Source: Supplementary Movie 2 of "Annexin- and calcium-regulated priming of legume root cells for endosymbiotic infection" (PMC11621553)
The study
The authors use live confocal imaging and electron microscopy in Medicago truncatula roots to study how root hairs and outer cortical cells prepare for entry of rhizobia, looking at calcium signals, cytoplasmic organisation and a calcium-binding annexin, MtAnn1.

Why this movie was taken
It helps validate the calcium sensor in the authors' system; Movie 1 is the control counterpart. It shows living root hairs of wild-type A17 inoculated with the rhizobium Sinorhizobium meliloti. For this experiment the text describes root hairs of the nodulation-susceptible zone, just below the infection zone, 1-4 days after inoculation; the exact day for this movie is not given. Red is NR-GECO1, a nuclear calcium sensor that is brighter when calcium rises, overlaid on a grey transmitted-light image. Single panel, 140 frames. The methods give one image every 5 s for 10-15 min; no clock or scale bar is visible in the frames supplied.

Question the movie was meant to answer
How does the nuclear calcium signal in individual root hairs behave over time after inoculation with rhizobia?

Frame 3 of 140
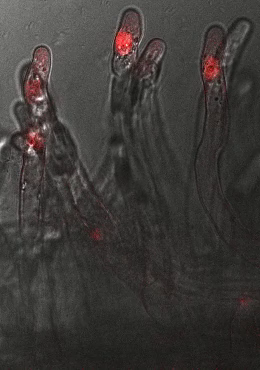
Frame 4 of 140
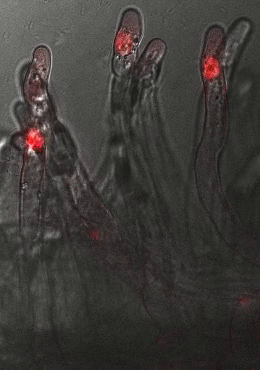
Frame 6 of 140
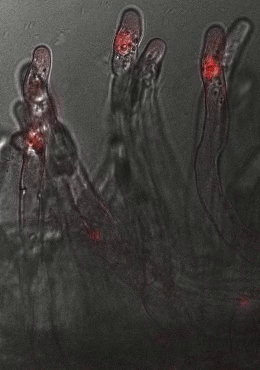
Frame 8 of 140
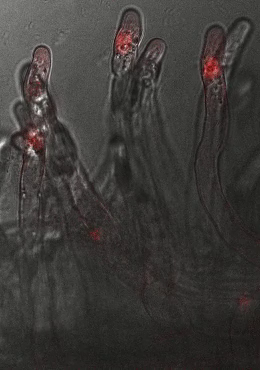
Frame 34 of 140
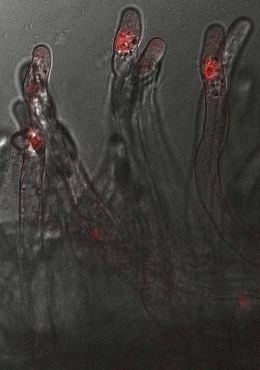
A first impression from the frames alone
Spike matching between two separate hairs changes from 1:1 to two-in-three, with skips about 20 frames apart. Seen (recorded spike frames): the short hair fires at 3, 11, 17, 26, 33, 39, 46, 52, 60, 66, 73, 79, 86, 93 and 100. The tall hair fires at 3, 10, 18, 25, 31-32, 40, 52, 61, 72, 79, 92 and 100, always within one or two frames of a short-hair spike. The sheets show both bright at 52, 79 and 100. Up to about 40 they match one for one. After that the tall hair misses 46, 66 and 86, exactly 20 frames apart, so it answers two of every three beats. Its gaps fall into single cycles (6-9 frames) and longer gaps (11-13 frames) that span two short-hair cycles. Two free oscillators averaging 44 s and 35 s should slide past each other instead. Inference: either a shared pacing input reaches both hairs and the tall hair sometimes fails to reload in time, or this is chance, since it is the best of ten pairs and the hairs have similar periods. No route for a signal is visible.

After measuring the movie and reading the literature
Two root hairs' calcium beats match, perhaps by chance
In one pair of root hairs, all 12 calcium pulses seen in one nucleus over about eight minutes fell within five seconds of a pulse in the other, first one-for-one and then two-for-three, but this is one pair of 163 examined and the two hairs do not share cycle-to-cycle timing variations, so chance alignment of two similar rhythms is the likeliest reading.

Limits first. The tests that would decide coupling, recordings of 30 min or more at 1 s and silencing one hair, cannot be run on this file. Over all 163 nucleus pairs in the two spiking movies, the match is not significant (p=0.135).

After rhizobia arrive, each Medicago root-hair nucleus pulses with calcium, here about every 35-45 s. The first reader noticed that two hairs that do not touch seem to keep time, one later skipping every third beat.

What is seen is real. All 12 tall-hair spikes fall within 5 s of a short-hair spike, and the tall hair is silent at short-hair beats 46, 66 and 86, without a rise above noise. Flicker, drift, bleed and repeated frames are excluded. After frame 101 focus is lost. The nuclei are about 55 um apart (my estimate from the scale bar).

Is it coupling? Within this movie the match is unusual: corrected p 0.005-0.013, first of 163 pairs, and some pair reaches a complete match in only 1.7% of shuffled data sets. But it depends on the measure: phase locking fails correction (0.17-0.25), and a tolerance of 0 or 2 frames gives uncorrected 0.11 and 0.06. The 1:1 stretch is expected of two near-equal clocks (0.06-0.24); six later intervals carry the surprise.

If the tall hair answered the short one, late beats should be late in both. In eight single-cycle intervals they are not (r=-0.11), and the tall hair is steadier than its supposed driver. Three two-cycle intervals do correlate (0.87), too few to weigh. Followers simulated with the observed offsets rarely look like this (p=0.018 and 0.019).

A common, very regular pacer would not need shared jitter. The low left nucleus partly fits the same 34 s grid (10 of 14 spikes), but the central (4 of 13) and right (3 of 14) do not, and neither original train is more clock-like than its own shuffled intervals.

In Movie 3, a different genotype, 0 of 153 pairs reach p<=0.005; the best matches 79%. Movie 1 lacks regular spiking.

The source paper scores spike number and amplitude per nucleus; the figures and supplements I opened show no between-hair timing. The nearest opened paper, a review, says adjacent cells share frequencies but not phase, and warns that frequency mismatch alone does not prove independence. 

Verdict: one real match in one pair. Chance alignment is most likely; a shared pacer for these two hairs remains possible; mechanism is untested.

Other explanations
1. The tall hair follows the short hair, about 3%. For: zero-lag match. Against: a simulated follower held to exactly the observed offsets gives single-cycle r median 0.62 and SD median 1.39; values as low as observed occur with p=0.018 and 0.019 (unconditioned 0.013 each). The coincidence test detects such followers 98-100% of the time on Movie 2-like trains. Eight intervals only, so this weighs against but does not exclude.
2. A common regular pacer near 6.84 frames (34 s), tall hair sometimes failing to reload, about 14%. For: predicts no shared jitter (r median 0); short and tall lie within 1 frame of the fitted grid in 12/15 and 7/12 spikes, and the low left nucleus in 10/14, against about 29% expected (grid was fitted to the first two, so only the third is independent, and its phase index is weak, R 0.37). Against: central 4/13 and right 3/14 ignore the grid; equal fitted periods follow largely from both trains starting at 3 and ending at 100; neither train is more grid-like than its own shuffled intervals (p=0.25, 0.19).
3. Common reset at the start (mounting or first light), then drift, about 8%. For: five of five bright nuclei spike in frames 2-5 and again in 10-13. Against: does not predict the late 2:3 match. Not formally tested.
4. Artefact, about 2%: flicker, drift, bleed and duplicates checked and rejected.

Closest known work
Nearest: PMC6539980 (review, opened in passages): adjacent cells do not oscillate in synchrony but mostly share similar frequencies and spike shapes; spiking is thought cell-autonomous, though frequency mismatch does not itself prove independence. Same: near-equal rhythms in different hairs, and the independence question. Left as new: one example of complete 12/12 matching passing from 1:1 to 2:3, without evidence that it is coupling. 
PMC2722092 (opened in passages): nonlinear, possibly chaotic spiking; raises chaos control as a way to synchronise separate components; no cell pairs in the passages read. 
PMC5835324 (opened in passages): NR-GECO1 sensor; coordination of nucleus and cytoplasm within one hair. 
PMC3908372, PMC4736677, PMC9060481, PMC11839481: search openings only, not opened.

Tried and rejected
Flicker, drift, bleed, duplicate frames: rejected. Sub-threshold rises at the three skips: none above noise. Rigid shift: zero best, +/-7 frames 91%. Epoch split: 1:1 part uninformative. Shared jitter: absent in 8 single cycles. Follower simulations: disfavoured, also when held to the observed offsets. Common grid: two of the other three bright nuclei ignore it, one partly fits; this corrects my earlier statement that all three ignore it. Joint correction over 163 pairs: 0.135; this replaces my earlier rough 0.25-0.5. After frame 101: focus lost. Movie 1 auto-peaks are noise and slow drift. Movie 3: two pairs with RMS p<=0.002 but at most 79% coincidence. Six literature searches (15, 16, 19, 20, 24, 25) found no between-hair locking.

